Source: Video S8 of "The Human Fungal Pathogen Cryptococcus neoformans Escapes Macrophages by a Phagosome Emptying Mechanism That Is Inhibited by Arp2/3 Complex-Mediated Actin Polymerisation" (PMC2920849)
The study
The authors film cultured macrophages that have taken up the fungal pathogen Cryptococcus neoformans. Earlier work had reported that live yeast can leave a host macrophage without lysing it. The authors study host actin around the yeast-containing phagosomes, the integrity of the phagosome membrane, and the fate of the yeast.

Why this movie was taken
It is one of the movies using fluorescent dextran as a probe for the phagosome. Antibody-opsonised yeast (strain ATCC90112 unless stated otherwise) were given to macrophages with 70 kDa dextran in the medium, so dextran was taken up into the phagosome with the yeast; cells were then washed and filmed. Left: phase contrast. Right: wide-field fluorescence of TRITC-dextran (a related figure legend says FITC-dextran). The macrophage line is not stated for this movie (RAW actin-GFP or J774). No drug treatment is mentioned. One frame every 120 s, 35 frames, so about 68 min; no printed clock or scale bar.

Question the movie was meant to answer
Where is the dextran signal relative to the yeast and macrophages, and does either the signal or the position of the yeast change over time?

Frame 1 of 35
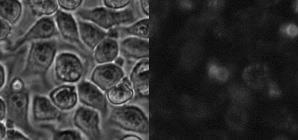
Macrophages engulf antibody-coated *Cryptococcus* through Fc receptors, and actin-driven membrane closes around each yeast to form a phagosome. That compartment normally fuses with endosomes and lysosomes to become acidic and degradative, but *Cryptococcus* is known to survive and even divide there. It can also leave a living host, a process called vomocytosis. Here, 70 kDa dextran swallowed with the yeast marks the phagosome lumen. Dextran is too large to cross an intact membrane, so retention means a sealed compartment, spread through the cytosol means a leak, and loss to the medium means the phagosome has opened to the outside.

At the start, the macrophages form a crowded, mostly spread layer with visible nuclei. A rounded macrophage near the centre holds two adjoining dextran compartments, a larger disc and a smaller, brighter one. A phase-bright body sits in the middle of the disc, while another lies only at the rim of its neighbour, so the dextran is the better guide to where the yeast are. A companion recording of what appears to be the same field shows a single dextran ring here that later gains a smaller lobe, so the pair is probably a mother yeast and its daughter in one phagosome. The cytoplasm is comparatively dark, so the compartments appear largely intact. A cell at the field's edge has a similar one. A neighbouring polygonal macrophage carries faint puncta around its nucleus, probably dextran taken up by fluid-phase endocytosis. A small phase-bright body beside another macrophage lacks clear dextran and may be an extracellular yeast. No escape can be judged from one frame.

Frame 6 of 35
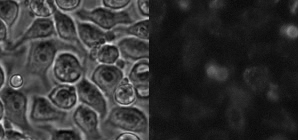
The central phagosomes keep their cargo over these 10 minutes. The two adjoining dextran compartments stay with the two phase-bright bodies, and the host cytoplasm does not fill with signal. The disc looks slightly less crisp, but with no accompanying cytosolic rise this is as likely focus as leakage. The edge macrophage's compartment also remains bright.

Elsewhere, a macrophage up and to the right of the central host changes quickly: it is smooth at first, then over the last few minutes it contracts and pushes out a cluster of small vesicle-like blebs on one side. This is probably actomyosin-driven cortical blebbing, perhaps early apoptosis. No distinct dextran-filled compartment is visible in it, so its behaviour cannot be tied to a yeast here. The already rounded, refractile macrophage narrows but keeps a stalk of blebs and its dextran. The dextran-negative body near the other macrophages jitters back and forth, supporting the idea that it is outside the cells. No yeast is seen leaving a host.

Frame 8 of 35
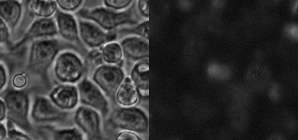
The central host still holds its cargo. Both dextran-marked phagosomes stay with the phase-bright bodies, and the surrounding cytoplasm does not gain signal. The dextran spots do merge and dim, but the edge macrophage's compartment and the faint endocytic puncta blur at the same time, so focal drift is a better explanation than simultaneous leakage.

The blebbing macrophage is still mechanically active. Its blebs swell into a larger cluster within two minutes, then two minutes later the cell body is compact and smooth-edged again, with a flattened, less distinct group of vesicles beside it. Such rapid remodelling fits pressure-driven blebs that actomyosin then pulls back, though some may have detached. Death is possible but not shown. The stalked, refractile macrophage keeps its shape.

The dextran-negative body now shows a small knob on its rim, probably a bud. This strengthens its identity as a yeast; rotation may have exposed the bud, since four minutes is short for growth. No yeast is expelled.

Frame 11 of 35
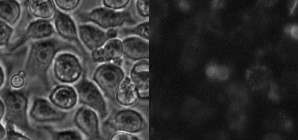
The central host's phagosomes are still sealed as far as the dextran can report. Over these six minutes the signal separates again into two adjoining spots, while the cytoplasm stays dark. The endocytic puncta in the polygonal macrophage sharpen along with them, supporting focal drift as the cause of the earlier merging and dimming.

The blebbing macrophage keeps cycling. It looks compact again midway, then elongates and bulges, its body continuous with the bleb cluster. The cluster therefore probably stayed attached rather than being shed, and repeated contraction of a weakened cortex would explain the swings. The stalked macrophage now also remodels, with more vesicle-like blebs crowding its neck while its faint dextran persists. Both could be early apoptosis, but neither has visibly lysed.

The dextran-negative yeast keeps its knob in every frame, favouring a real bud. The bud now stands out further and widens from about 40% to nearly half of the mother's diameter, while the mother keeps its size. Growth is therefore possible, although a turn into profile and a change of focus could add to it. No yeast leaves a host.

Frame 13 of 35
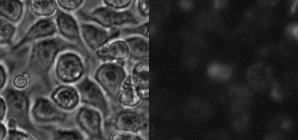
The central macrophage still keeps its dextran compartments together, with no sign of release. Their two signals blur into each other and dim, but the polygonal macrophage's endocytic puncta soften too and the total signal over the host is unchanged, so focal drift again fits better than phagosome fusion or leakage. The host's two phase-bright bodies are much smaller than the free yeast; one lies centrally in the larger dextran compartment and may be the refractile part of a yeast, while the other lies at the edge of the smaller compartment and may be a granule.

The blebbing macrophage stretches, then rounds up into a smooth body against a persistent bleb cluster, again consistent with cortical contraction. The stalked macrophage broadens and becomes coarsely vesiculated while retaining dextran. Its changes could reflect early apoptosis, but it has not visibly lysed. A round protrusion on a macrophage above them flattens against its neighbours, probably a dynamic bleb.

The extracellular yeast keeps its bud without measurable growth over these four minutes and shifts with the whole field. No yeast leaves a host.

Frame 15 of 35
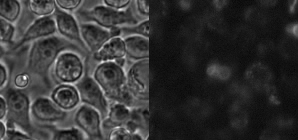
The stalked, refractile macrophage appears to collapse. It is rounded, sharp-edged and full of coarse vesicles at first; within two minutes its bright outline is gone, leaving a flat, granular, low-contrast patch against its neighbour. Such abrupt loss of refractility suggests the plasma membrane ruptured and dense cytoplasm escaped, probably lysis after apoptotic-like blebbing, although rapid flattening is possible. Its dextran stays as a small irregular cluster, so some vesicles probably remain closed. No yeast is seen emerging, so this is not evidence of vomocytosis.

Nearby, the macrophage at the field's edge swells into a large pale dome, possibly by taking up water, while the one below draws in its margin. The first blebbing macrophage becomes coarsely vacuolated.

The central host, by contrast, stays rounded and keeps both dextran compartments, which resharpen together with the endocytic puncta as focus returns. The extracellular yeast's bud moves from its rim to lie over the mother cell, consistent with free tumbling.

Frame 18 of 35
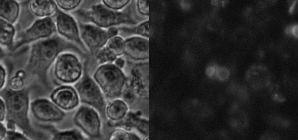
Damage spreads among the macrophages on the edge side, while the central host keeps its phagosomes closed. The swollen dome collapses within two minutes, leaving dark granular remnants where its smooth outline had been. This supports the idea that it was taking on water and suggests its membrane ruptured. The shrunken macrophage below swells just as abruptly into a smooth-edged sphere attached to its drawn-in body and holds that shape. The sphere keeps a refractile rim and granular contents, so it is probably a large bleb or a rounded-up cell body, not a lysed cell.

The first blebbing macrophage loses its bright, refractile edge more gradually, separating into a pale rounded body and a granular cluster. It is probably losing dense cytoplasm too, so its death now looks more likely than continued bleb cycling.

In the central host, the two dextran compartments sharpen, and one looks faintly ring-like, as expected if dextran fills the space around a yeast that excludes it. The extracellular yeast tumbles its bud back into profile as a distinct daughter, now about 60% of the mother's diameter compared with about 40% when first seen, so it has probably grown.

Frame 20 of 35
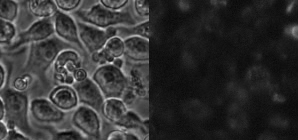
The central macrophage opens its phagosomes and expels their contents, the first event here that fits vomocytosis. Within two minutes both dextran signals vanish together: about 90% of the signal over the host is lost, leaving it no brighter than its surroundings, while the dextran at the field's edge and the faint endocytic puncta persist, so focus or bleaching cannot explain the loss. At the same moment the rounded host becomes a crescent, with several round bodies clustered in its hollow. By two minutes later, one ringed, yeast-sized body sits outside against a neighbouring macrophage. Some of the others may be yeast, and some host blebs or vesicles.

Had the dextran only spread into the cytosol and stayed there, the host as a whole should still glow, so it has left the cell. Direct escape into the medium, as phagosome membrane fuses with the plasma membrane, is probable but not shown. A brief cytosolic leak could precede it: other work reports dextran leaking from cryptococcal phagosomes into the cytoplasm [PMC4756110], and in a companion recording a phagosome loses its dextran over several frames, with the yeast still inside, without an obvious cytosolic rise. The simultaneous loss fits one shared phagosome, as expected of a mother and daughter.

The crescent keeps a smooth, refractile edge, unlike the neighbours that collapsed, which argues against simple lysis. Its survival still has to be shown.

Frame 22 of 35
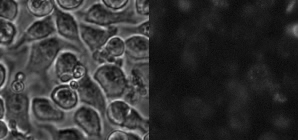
The central macrophage survives the opening of its phagosomes and rebuilds its shape. Over four minutes the hollow of its crescent fills in and the cell becomes a compact, smooth-edged oval with dense, granular cytoplasm, probably as the actomyosin cortex contracts and cytoplasm flows back into the emptied space. The neighbours that collapsed became flat, pale remnants instead, so this recovery strengthens the case for non-lytic expulsion.

The released bodies rearrange at its margin: one yeast-sized body with internal structure sits against the host's side, a smaller one lies in the gap by the next macrophage, and a lens-shaped body remains at the host's base. The last could be a bleb or a yeast still partly held. Neither the host nor these bodies regains dextran, while the edge compartment stays bright, as expected if the probe diluted into the medium.

The extracellular yeast turns so that its small daughter lies in clear profile; tumbling explains this better than growth.

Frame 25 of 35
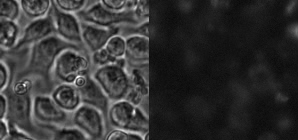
The central macrophage stays intact for at least ten minutes after expulsion, keeping a smooth, refractile margin and dense, granular cytoplasm, which further favours a non-lytic exit. Its neighbours lost that refractility within two minutes of collapsing.

One released body now separates from the host: the small one in the gap between the two macrophages drifts outward by nearly its own width and sharpens into concentric rings, as expected of a walled, encapsulated yeast. It is only about two-thirds as wide as the free mother yeast, so it may be the daughter of an expelled pair. It is probably carried passively, since *Cryptococcus* is non-motile. It carries no dextran, so its phagosomal fluid did not visibly travel with it.

The larger body at the host's side is about as wide as the free mother yeast, but it loses its bright interior and becomes a pale, thin-rimmed dome with dark granules, continuous with the host's outline. It could be a yeast still held or being recaptured, or a host bleb.

Near the field's edge, the macrophage that had ballooned into a sphere becomes a broad, smooth oval continuous with its dark cytoplasm, so it had not lysed. The budded extracellular yeast keeps tumbling, its daughter swinging over the mother.

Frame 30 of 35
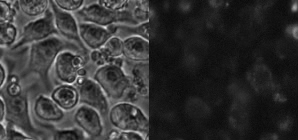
The central macrophage is still intact about twenty minutes after expulsion, with a smooth margin and granular cytoplasm, and it holds no dextran signal. This sustained integrity further supports non-lytic release. The dome at its side becomes a smaller, sharply ringed body, a dark core inside a bright ring. That favours a yeast lying against or partly within the host margin over a simple bleb, though focus has shifted and recapture is not shown. A further small, evenly dark body comes clear of the host between this one and the released body in the gap; lacking rings, it is more likely a bleb or fragment of host cytoplasm than a yeast. The released body in the gap barely moves; its rings give way to a bright spot, probably through focus or rotation.

The dextran compartment at the field's edge remains and looks partly ring-like as focus sharpens, consistent with a closed phagosome around a yeast. The first blebbing macrophage's pale sphere gradually loses its crisp rim beside its vesicle cluster, consistent with continuing degeneration, and a macrophage at another border of the field becomes coarsely vesiculated in the last few minutes.

The extracellular yeast pivots until its daughter stands in clear profile, joined by a narrow neck. The pair turns as one unit, so the bud is still attached, with no clear growth in these ten minutes.

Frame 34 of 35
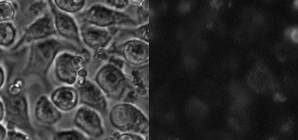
The first blebbing macrophage breaks down while the central host survives. The dying cell's pale sphere keeps a closed, round outline for about four minutes. It then becomes ragged and granular as a gap opens beside the neighbour above, and within two more minutes it is gone, leaving dark fragments. The membrane around it had probably held until now, so this looks like the final rupture after prolonged blebbing and swelling. Nearby macrophages round up or draw back as the contact is lost. No dextran flash marks the collapse, consistent with this cell having no obvious loaded phagosome.

It is not alone. A rounded macrophage at another border of the field loses its outline by about 62 min and leaves a granular patch, probably also lysis. The large oval macrophage near the lower edge of the group, which had ballooned and recovered, holds pale vacuoles until 64 min; by 66 min they are gone and its cytoplasm is clearing.

The central host, by contrast, keeps its smooth margin and granular cytoplasm about 30 minutes after expulsion, still without dextran, strengthening the case for non-lytic exit. The bodies along its side barely move, so neither dispersal nor recapture is shown, though a pale bleb-like dome has begun to bulge beside it. The edge phagosome and the small dextran cluster left by the stalked macrophage persist, so the host's lost signal is not general fading. The extracellular yeast tumbles with its daughter attached.

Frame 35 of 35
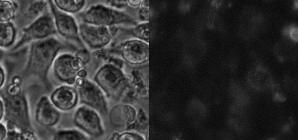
Another macrophage probably ruptures in the final two minutes. The large oval cell near the lower edge of the group, already clearing two minutes earlier, loses the rest of its dense, granular cytoplasm and becomes a pale sphere with folded membrane or vesicles on one side, a separate dark fragment lying beyond it. This repeats the swelling and collapse of its neighbours. A cell at the opposite lower edge also turns coarsely granular, probably another collapse, and a faint dextran spot appears there, perhaps a vesicle moving into focus.

The central host stays refractile and granular just over 30 minutes after expulsion, without regaining dextran. The pale, round bleb-like dome still lies beside it, but which cell made it is unclear. The released bodies stay at its margin, and the edge phagosome keeps its dextran.

Overall, the paired loss of dextran with host survival best fits non-lytic release, though two-minute sampling cannot exclude a brief cytosolic leak, and nearby deaths leave the host's longer-term fate open.

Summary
Macrophages engulf antibody-coated *Cryptococcus* into phagosomes; co-ingested 70 kDa dextran reports whether each compartment stays sealed. From 0 to 34 min, a rounded central macrophage kept two adjoining dextran compartments, one larger than the other, in a dark cytoplasm. A companion recording of apparently the same field shows one dextran ring gaining a smaller lobe, so they are probably a mother and daughter yeast sharing a phagosome. Brief dimming matched focus drift. Between 34 and 36 min both signals vanished together and the host became a crescent with round bodies in its hollow. By 42 min it was a compact, refractile oval, and by 48 min a small ringed body, probably a yeast, lay separate in the gap beside it. The host stayed intact to 68 min without regaining dextran, best fitting non-lytic expulsion. Membrane fusion probably opened the phagosomes to the medium, but fusion itself is not visible.

Neighbours fared differently. One macrophage collapsed by 26 min and another by 30 min. A third blebbed from about 6 min and broke down by 66 min, one at another border probably lysed by about 62 min, and another, which had ballooned and recovered, probably ruptured by 68 min. An extracellular yeast tumbled with its bud attached. The bud widened from about 40% to 60% of the mother's diameter between 14 and 32 min, probably growth, with little change afterwards.

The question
Partly answered. Dextran first marks two compartments inside the central macrophage, where phase contrast outlines the yeast poorly (frames 1, 11, 18). Both signals are gone by frame 19, as the host changes shape. Frame 20 shows bodies at its margin, and frame 25 a ringed body outside. Dextran in the edge compartment persists to frame 35, so bleaching or focus does not explain the loss. The yeast therefore probably left as the signal disappeared. About 90% of the host's signal was lost in that interval, so the dextran did not simply stay in the cytosol. The order within those two minutes is unresolved: dextran could have leaked into the cytosol first, briefly or too dilute to detect. How many bodies are yeast, and whether one remains partly held, is also unclear.

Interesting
1. Both dextran compartments emptied within one frame interval. One phagosome holding mother and daughter would explain this; two phagosomes with one exit or one host-wide trigger remain possible. The timing is clear, the shared phagosome an inference from the companion recording. The bodies seen afterwards, one the width of the free mother and one about two-thirds of it, fit but do not prove it. Confocal imaging every few seconds with a membrane marker could separate these.

2. The host passed from crescent to compact oval in about six minutes. Cortical contraction may expel the cargo or simply repair shape afterwards. The recovery is clear, its cause uncertain. Imaging myosin II and membrane tension while inhibiting contractility would test whether contraction precedes release.

3. Several macrophages died, most on one side of the host but also at other borders of the field, with blebbing or swelling before collapse, and at least one left dextran spots behind. Death might spread through released factors, or follow infection, dextran loading or phototoxicity. The collapses are fairly clear, any link between them weak. Annexin V, propidium iodide and caspase reporters, with uninfected and unilluminated controls, could identify the death type and its cause.

